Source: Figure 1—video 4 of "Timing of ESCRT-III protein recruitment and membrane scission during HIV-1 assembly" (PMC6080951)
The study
The authors image single HIV-1 virus-like particles assembling at the plasma membrane of living human cells by TIRF microscopy, and test how ESCRT-III proteins and the ATPase VPS4 relate in time to Gag assembly, membrane bending and scission (separation of particle from cell).

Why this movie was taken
It is a close-up of one assembly site in an HEK293T cell expressing untagged Gag, Gag-pHluorin and mCherry-VPS4A. Left: Gag-pHluorin, a viral structural protein with a pH-sensitive GFP (dimmer when more acidic). Right: mCherry-VPS4A, same site. CO2 in the medium is switched between 0 and 10% every 10 s to swing cytosolic pH; whether the Gag signal follows these swings is used to test whether the particle interior is still connected to the cytosol. The printed clock (min:s) runs from 00:00 to 33:53, about 4 s per movie frame, although many frames may be duplicates (Methods state image pairs every 2.5 s). No scale bar.

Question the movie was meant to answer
At a single site, how do the Gag signal, its response to CO2 switching and the VPS4A signal change over time, and how are they timed relative to each other?

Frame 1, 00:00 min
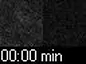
HIV-1 Gag is made in the cytosol and binds the inner face of the plasma membrane, where a few thousand copies normally join into a curved lattice that pushes the membrane outward into a bud. From other work, Gag's p6 domain then recruits TSG101 and ALIX, which bring in ESCRT-III. ESCRT-III filaments act at the narrow neck, and the ATPase VPS4 removes and recycles their subunits; how this relates in time to scission is the question here. The CO2 switching acidifies and restores the cytosol every 10 s. While the neck is open, protons should equilibrate with the bud, so Gag-pHluorin should dim and recover with the cytosol; once the neck is cut, the particle's interior should stop following.

At the start, this patch of membrane has no recognisable assembly site. Gag-pHluorin gives only a faint, mottled signal with no spot standing out, which fits free cytosolic Gag and perhaps scattered membrane-bound molecules; a very small Gag cluster could be hidden in it. mCherry-VPS4A is even fainter and shows no focus, as expected if VPS4A is still dispersed in the cytosol with no ESCRT-III here to act on. One frame cannot show the pH response.

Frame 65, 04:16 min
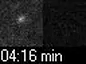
Gag has begun assembling at this site. A faint Gag-pHluorin cluster emerges from the haze by about 01:15, shifts by roughly its own apparent width between about 02:00 and 03:00, then settles and brightens steadily to 04:16. The shift suggests that a small nascent Gag cluster can still slide along the membrane before the lattice grows, although one patch fading while a neighbour takes over would look similar. The gradual rise fits a lattice that keeps adding Gag, probably from the cytosol and from membrane-bound molecules nearby; a finished particle drifting into the TIRF field would more likely arrive at full brightness.

The surrounding Gag-pHluorin haze already swings every 20 s, which reports cytosolic pH following the CO2 switching. The young cluster begins to swing with it, as expected for Gag exposed to the cytosol.

mCherry-VPS4A does appear briefly nearby: an elongated patch beside the site at 03:40 moves away within about 8 s and is gone by 04:00. It does not stay with the Gag, so it is more likely a passing VPS4A-bearing structure, perhaps a vesicle, than recruitment to this bud. Early Gag growth otherwise proceeds without detectable VPS4A.

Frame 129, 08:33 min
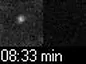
The main burst of Gag assembly ends in this interval. The Gag-pHluorin focus keeps brightening until about 05:40, then holds the same average from about 06:00 to 08:33, roughly a quarter above its 04:00–05:00 level. That is some four and a half minutes after the cluster emerged, quicker than the 8–9 min for 90% completion averaged over many HIV-1 sites (PMC2766258), though a slower addition could continue beneath the swings.

Those swings are now strong and regular. The focus, measured above the haze, loses about 30% of its brightness in each acid phase and regains it in each recovery, in step with the cytosolic haze, which loses about a quarter. The low moments between 06:25 and 07:49 are simply acid or near-acid phases of this 20 s cycle, not departure of Gag. The assembled Gag therefore senses cytosolic pH, as expected while the bud is still open or the lattice still lies against the membrane; the focus is too small to show curvature.

mCherry-VPS4A forms no focus at the site, so the rapid phase of Gag assembly finishes without detectable VPS4A.

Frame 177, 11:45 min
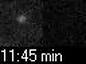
The assembled Gag shares the cytosol's pH, and its rapid accumulation is over. The Gag-pHluorin focus follows the haze through every 20 s CO2 cycle of this interval: for example, both are dim at 09:05, bright at 09:37, fairly bright at 11:13 and dim at 11:45. The focus above haze drops by about 30% in acid phases, far more than changing haze over it could explain, and recovers within seconds, so Gag is not leaving the lattice. Protons therefore still reach the assembled Gag, as expected before scission.

Averaged over whole cycles, the focus gains little, at most about 15% since 06:00. The site has thus passed from fast growth, which ended near 05:40, to a near-plateau in which a little more Gag may still be added.

mCherry-VPS4A still forms no focus, so the near-plateau begins without its detectable recruitment.

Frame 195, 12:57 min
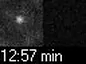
The Gag lattice is most likely still open to the cytosol, because it keeps the acid-and-recovery rhythm of the CO2 cycle. The Gag-pHluorin focus and surrounding haze are dim at 11:45, bright at 11:57, dim at 12:09, intermediate at 12:21, bright at 12:33, dim at 12:45 and bright at 12:57. These moments give one consistent 20 s cycle, which random focus drift would not produce, although focus shifts locked to the medium switching are not excluded. Protons therefore appear to reach the assembled Gag, as expected before scission.

Gag shows no clear net gain here: moments one minute apart, at the same phase, look similar, which supports a near-plateau over this minute.

mCherry-VPS4A still makes no focus, so the near-plateau site has no detectable VPS4A.

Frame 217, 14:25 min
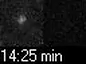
The assembly site has nearly stopped gaining Gag but still appears open to the cytosol. The Gag-pHluorin focus and the surrounding haze stay on the 20 s cycle established earlier: bright at 13:13 and 13:57, dim at 13:25 and 14:25, and in between at 13:41 and 14:09. These new moments fall where that rhythm predicts, which strengthens the case that protons are still reaching the assembled Gag through an uncut neck.

The faint focus at 14:25 is therefore best read as acidified pHluorin rather than Gag lost from the lattice, since 13:25, one minute earlier and at the same phase, is similarly dim. The matching bright moments at 12:57 and 13:57 also reach about the same level, so the Gag plateau holds, within what can be judged by eye.

mCherry-VPS4A still shows no focus. Reaching near-full Gag content has thus not by itself brought detectable VPS4A to this site or visibly closed off its interior; a brief or weak recruitment could have been missed.

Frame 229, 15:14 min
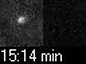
The assembly site still senses cytosolic pH, so its neck is probably still uncut. The Gag-pHluorin focus and the surrounding haze are bright at 14:33, intermediate at 14:41, fairly dim at 14:49, bright at 14:57, dim at 15:05 and bright again at 15:14, each where the 20 s CO2 cycle predicts. The full focus at 15:14 is therefore best read as pHluorin recovering from acidification, not as a burst of new Gag.

Comparing whole cycles over longer spans, however, the focus has gained about a fifth since 10:00, more than the haze has. The lattice therefore seems to be filling slowly after its fast phase rather than standing at a strict plateau, although a slight approach of the bud to the coverslip would also brighten it.

mCherry-VPS4A still gathers no focus at the site; the isolated specks at 15:14 lie away from the Gag position and look like camera noise. Most of the Gag has thus been present for several minutes with no detectable VPS4A and no sign of sealing. Slow completion of the lattice, ESCRT recruitment or neck maturation could be what is still awaited; this movie does not show which.

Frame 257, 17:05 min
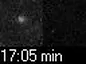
The bud remains open to the cytosol throughout this interval. The Gag-pHluorin focus recovers in every bright phase of the 20 s CO2 cycle, including 15:33–15:37, 15:57, 16:37 and 16:57, and falls again in every acid phase. The moments at 15:49, 16:09 and 16:29 look intermediate because they lie just after the dimmest phase, where the cytosol is starting to recover, while 16:45 and 17:05 fall in the dimmest phase itself. The apparent fading across these moments is therefore acidification caught at successive phases, not loss of Gag or sealing. A particle sealed in either phase would have stopped swinging.

The cycle-averaged Gag signal is about that of the preceding two minutes, so no Gag is being shed.

mCherry-VPS4A still makes no focus at the Gag site; the speck at 17:05 is a single-point flash away from it, where one appeared at 15:14, so it is probably camera noise rather than recruitment to this bud.

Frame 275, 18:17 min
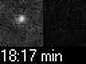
The bud is still open to the cytosol. The Gag-pHluorin focus recovers with the surrounding haze at 17:17, weakens at 17:29, is intermediate at 17:41, brightens at 17:53, dims at 18:06 and is bright again at 18:17, all as the 20 s CO2 cycle predicts. A sealed particle should hold its trapped pH, so the recovery after 18:06 shows that the neck was still passing protons then.

Gag content changes little over this minute, since 17:17 and 18:17, at the same phase, look similar, as do the dim moments at 17:05 and 18:06. Any continuing addition is slow enough to be visible only over several minutes.

mCherry-VPS4A makes no focus at the Gag site, and the off-site speck at 17:05 does not persist. With most of its Gag in place, the bud is thus still without detectable VPS4A.

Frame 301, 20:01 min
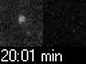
The bud remains open to the cytosol. Gag-pHluorin is bright in both the focus and the haze at 18:33 and 18:53, intermediate at 19:09, weakest at 19:25 and 19:45, and partly recovered by 20:01. The bright phases at 19:33 and 19:53–19:57, which lie between those moments, bring full recovery, so the apparent fade is only the 20 s CO2 cycle caught at successive phases, and scission has not occurred.

The bright phases at 19:33–19:57 are the strongest yet, and cycle for cycle the focus is about 30% above its level at 06:00–08:00, while the haze has gained only about 10%. The lattice therefore probably still adds Gag slowly, although movement of the bud toward the coverslip could contribute.

A faint, broad Gag patch lies nearby between about 17:00 and 20:00, too weak and variable to call a second assembly site. mCherry-VPS4A still makes no focus at the bud; the speck at 20:01 lies away from it and recurs at one fixed point, as a camera artefact would.

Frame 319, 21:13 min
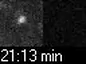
VPS4A arrives at the bud and leaves again while the neck is still open. mCherry-VPS4A is faintly visible at 20:49, clear at 20:53, strongest at 20:58, weaker at 21:01 and 21:05, and gone by about 21:09. This patch coincides with the Gag focus to within its own blur, stays there for about 16–20 s and is the strongest VPS4A signal seen so far. It fits a short-lived group of VPS4A molecules acting on ESCRT-III at the neck. In other live imaging, ESCRT proteins visit HIV-1 buds for about 45 ± 30 s after assembly (PMC7551432), so this visit is short but within that range; its dim start and end may be hidden.

The neck stays open to protons throughout. Gag-pHluorin in the focus is bright at 20:37, dim at 20:45, bright at 20:58 when VPS4A peaks, dim at 21:05 and bright again at 21:13, in step with the haze and the 20 s CO2 cycle. VPS4A recruitment and departure thus do not coincide with sealing; any scission must follow.

The Gag signal, averaged over whole cycles, is at its highest so far, so VPS4A comes at the end of the slow filling of the lattice, about 15 min after fast assembly ended.

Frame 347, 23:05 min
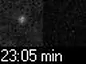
The bud loses its open connection to the cytosol: its neck is most likely cut here, shortly after VPS4A has left. The Gag-pHluorin focus makes its last full recovery at 21:13–21:17 and dims normally with the cytosol at 21:25. In the next bright phase the haze recovers, but the focus does not at 21:29–21:33 and only partly at 21:37. By 21:53–21:57 it stays close to its acid-phase brightness although the haze is fully bright, and this continues to 23:05. Its swing falls from about 30% to a few percent, while the cytosol's swing is unchanged.

The focus stopping at the low end of its range suggests that the particle sealed during or just after the acid phase around 21:25, trapping acidic cytosol. The similar brightness before, in acid phases, and afterwards argues against sudden loss of Gag.

The response begins to fail about 20–28 s after VPS4A was last visible at 21:05, and is largely gone within 50 s. VPS4A therefore comes and goes before scission at this site. A neck plugged by protein could look the same as a cut one. mCherry-VPS4A does not return; the off-site specks are fixed camera points.

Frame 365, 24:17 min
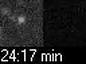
The particle stays largely cut off from the cytosol, as expected after scission. The Gag-pHluorin haze still swings fully between bright moments such as 23:17, 23:53 and 24:17 and dim ones such as 23:05 and 24:05, whereas the focus varies by only about a tenth on average. Single moments can mislead: the focus is rather weak at 24:05 and stronger at 24:17, but at 23:42–23:53 it does not rise although the haze goes from low to bright.

A small response remains, about a fifth of that before sealing. It could come from a little Gag at the membrane beside the particle that is still exposed to cytosolic pH, or from a slight residual leak through a plugged neck. The focus also dims slowly, which fits bleaching, continued acidification or movement out of the TIRF field, and these cannot be separated here.

A neighbouring Gag patch brightens near the bud at 24:17. mCherry-VPS4A makes no focus at the site, so its brief visit before sealing has not been repeated.

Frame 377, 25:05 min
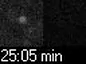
The particle remains sealed or nearly so, and a neighbouring Gag cluster shows what a connected one does. The Gag-pHluorin haze is dim at 24:25 and 25:05 and bright at 24:33 and 24:57. The particle's focus changes little across these phases: it is about as bright at 24:25 as at 24:33 and 24:57, and slightly lower at 24:49 and 25:05. A particle open to the cytosol would have brightened by nearly half in each recovery, as this one did before 21:20.

The neighbouring Gag patch, present since about 24:15, instead swings with the haze, being strong at 24:57 and nearly lost at 25:05. It is probably a small Gag cluster still exposed to cytosolic pH, so CO2 switching still reaches Gag at this part of the membrane and the particle's steadiness is a property of the particle. A fainter patch on the bud's other side at 24:49–25:05 is too weak to identify.

mCherry-VPS4A forms no focus at the particle.

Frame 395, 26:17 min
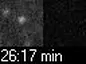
The particle keeps a nearly steady Gag signal while the cytosol goes on cycling, so its interior most likely remains closed. The Gag-pHluorin haze is bright at 25:17, 25:53 and 26:17 and dim at 25:29 and 26:05, but the focus at 25:53, 26:05 and 26:17 is practically the same. The small swing that remains averages about a tenth over this interval, compared with about 30% before sealing, and at 26:05 it cannot be seen at all. It may come from Gag at the neighbouring membrane rather than from inside the particle.

The neighbouring Gag patch recurs at 25:17, 25:53 and 26:17 and weakens at 26:05, ending slightly farther from the particle. It behaves as a small, mobile Gag cluster that still shares cytosolic pH, in contrast to the particle beside it.

mCherry-VPS4A makes no focus at the particle.

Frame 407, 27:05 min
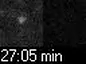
The sealed particle now shows no clear trace of the cytosol's pH cycle. The Gag-pHluorin haze is bright at 26:34 and 26:57 and dim at 26:25, 26:41 and 27:05, yet the focus is no brighter in the bright moments than in the dim ones; it is, if anything, stronger at 26:41 than at 26:57. The small response left over after sealing, about a fifth of the original, has faded into the noise. That could mean that a little cytosol-exposed Gag beside the particle has moved away, or that a slight residual leak has closed. The change is small beside the loss of response at 21:25–21:53 and does not mark a second scission.

The neighbouring Gag patch still weakens in acid phases such as 27:05 and returns in bright ones, so it remains exposed to cytosolic pH.

mCherry-VPS4A forms no focus here, and none is expected if the neck was cut more than five minutes ago.

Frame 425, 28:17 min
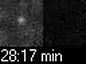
The particle remains closed to the cytosol. The cytosol still swings, since the Gag-pHluorin haze is bright at 27:18, 27:53 and 28:17 and dim at 27:29 and 28:05, but the focus stays at about the same level in all of these moments. That level is close to, or slightly below, what the open bud showed in acid phases, not in bright ones. Gag inside therefore seems to hold a trapped, rather acidic pH, as expected if the neck closed during an acid phase, although bleaching and distance from the coverslip also lower the signal.

A merely narrowed neck is a weaker explanation, because even a small pore should pass protons within seconds, but a neck plugged by protein cannot be excluded. The focus stays close to its place, so a separated particle has not drifted away.

The neighbouring Gag patch fades over this interval, either dispersing or leaving the TIRF field. mCherry-VPS4A forms no focus here.

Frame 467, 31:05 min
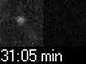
The particle most likely remains sealed off from the cytosol, because its Gag keeps its signal while the cytosol goes on cycling. The Gag-pHluorin haze is bright at 28:17, 29:13 and 30:37 and dim at 28:45 and 31:05, as the CO2 rhythm predicts, yet the focus is about equally strong in all five moments. Over these minutes its brightness shows no consistent relation to the haze, so reopening is unlikely.

The loss of response that began around 21:25 has now lasted more than nine minutes, which favours completed scission over a temporary constriction, although a lasting plug is still possible. The focus dims only slowly and shifts by no more than about a third of its apparent width, so the presumed particle probably remains held between cell and coverslip or tethered to the surface.

mCherry-VPS4A still forms no focus, so the sealed state persists without detectable VPS4A at the site.

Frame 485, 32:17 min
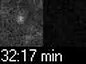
The particle most likely remains cut off from the cytosol, since its Gag no longer shares the cytosol's acid-and-recovery cycle. The Gag-pHluorin haze is bright at 31:17, 31:53 and 32:17 and dimmer at 31:29, 31:41 and 32:05, so CO2 switching still moves cytosolic pH. The focus, however, stays distinct throughout, and at 32:17 it is no brighter than at 32:05 despite the brighter haze. Before sealing, the same step from acid phase to recovery, as at 21:05 to 21:13, brightened it by nearly half. The sealed state has now lasted more than ten minutes, which favours completed scission, although a lasting protein plug would look the same.

The focus is slightly weaker than ten minutes ago but has no sudden loss and stays close to its place, so the presumed particle has probably not drifted off. Faint Gag patches nearby appear mainly when the haze is bright, as expected for Gag still exposed to cytosolic pH.

mCherry-VPS4A forms no focus at the site, giving no sign of renewed recruitment.

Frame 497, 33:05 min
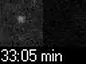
The particle most likely stays sealed, with the cytosol's pH swings no longer reaching most of its Gag. The cytosol completes more than two CO2 cycles: the Gag-pHluorin haze is bright at 32:17, 32:33 and 32:57, lower at 32:42, and dim at 32:25, 32:49 and 33:05. The focus stays compact and distinct throughout, including at 33:05.

The focus does brighten somewhat at 32:33 and 32:57 and weakens at 33:05, a swing well below the one before sealing and not present in every cycle, since 32:17 was as weak as 32:25. It is probably cytosol-exposed Gag passing over or beside the particle, although a slight proton leak cannot be excluded. Recovery at 32:57 argues against lasting Gag loss, and the nearly fixed position against release from the site.

mCherry-VPS4A forms no focus, so more than eleven minutes after its visit there is no sign of its return.

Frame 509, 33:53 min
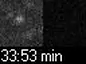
The particle stays sealed to the end of the movie, most likely as a severed virus-like particle held at the cell surface. The cytosol's pH still swings: the Gag-pHluorin haze is bright at 33:14, 33:37 and 33:53 and dim at 33:05 and 33:45. The focus remains distinct in the dim phases and gains almost nothing at 33:53, so protons from the cytosol no longer reach most of its Gag. The diffuse patches nearby weaken at 33:45 and return at 33:53, as expected for Gag still exposed to the cytosol. The focus has dimmed by nearly a fifth since 22:00, probably through bleaching or a slight move away from the coverslip.

Overall, Gag built up quickly until about 05:40, then rose slowly by roughly a third while the neck stayed open. VPS4A visited at 20:49–21:05, and the interior stopped following the cytosol from about 21:25 onward, over twelve minutes ago. At this site VPS4A therefore arrives after most of the Gag and leaves before the particle seals.

mCherry-VPS4A forms no focus now, as expected once the neck is gone.

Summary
HIV-1 Gag assembles on the inner face of the plasma membrane. While the bud's neck is open, its Gag-pHluorin shares the cytosol's pH. From other work, ESCRT-III and VPS4 act at the neck to cut it.

At 00:00 the membrane had no recognisable assembly site. A faint Gag cluster emerged by about 01:15, shifted by about its own width, then grew quickly until about 05:40. Afterwards it gained roughly another third, slowly, over 15 min. Throughout, the focus lost about 30% of its brightness in each acid phase of the 20 s CO2 cycle and recovered with the cytosol, so protons still crossed the neck. mCherry-VPS4A appeared at the bud at 20:49, peaked at 20:58 and was last visible at 21:05. The Gag focus still recovered fully at 21:13–21:17. From 21:25–21:33 it stopped following the cytosol, and by 21:53 most of the response was lost. It stayed lost to 33:53, most likely because scission had isolated the particle, although a protein-plugged neck would look similar.

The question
The movie answers it for this one site. Gag comes first: fast growth to about 05:40, then slow filling with an open interior. VPS4A follows about 15 min after fast growth ends, as a single visible visit of about 16–20 s at 20:49–21:05. Loss of pH response comes last: the swing falls from about 30% before 21:20 to about 10% or less afterwards, while the cytosol's swing is unchanged. It begins about 20–28 s after VPS4A was last seen and is largely complete within about 50 s. VPS4A therefore leaves before the particle seals. With a moment every 4 s, a 20 s pH cycle and a weak VPS4A signal, the lag is uncertain by about 10–20 s; a VPS4A signal below about a third of the peak could be missed.

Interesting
1. VPS4A has left before the neck closes to protons. Removing ESCRT-III subunits may allow the last membrane step, rather than VPS4A pulling at the moment of cutting. I am confident of the order here, but not of the mechanism. Imaging ESCRT-III and VPS4A together at many sites, with faster sampling and an ATPase-deficient VPS4, would test it.

2. The sealed particle keeps roughly the brightness of the open bud's acid phases, so it may have trapped acidic cytosol around 21:25. A weak response, about a fifth of the original, lingered until about 26:00; it could be Gag beside the particle or a slight leak. The focus then dimmed slowly, by bleaching or movement. I am moderately confident of the trapped acid and have low confidence in the leak. External pH pulses with a protonophore and a pH-insensitive Gag tag would separate these.

3. Two transient neighbours act as internal comparisons. A Gag patch near the particle at about 24:15–28:00 kept following the cytosol while the particle did not, so the particle's steadiness is its own. A VPS4A patch beside the young cluster at 03:40 moved off within seconds and had no effect on the Gag's pH response. It was probably a passing vesicle; I have low confidence in its identity, and an endosome marker would test it.

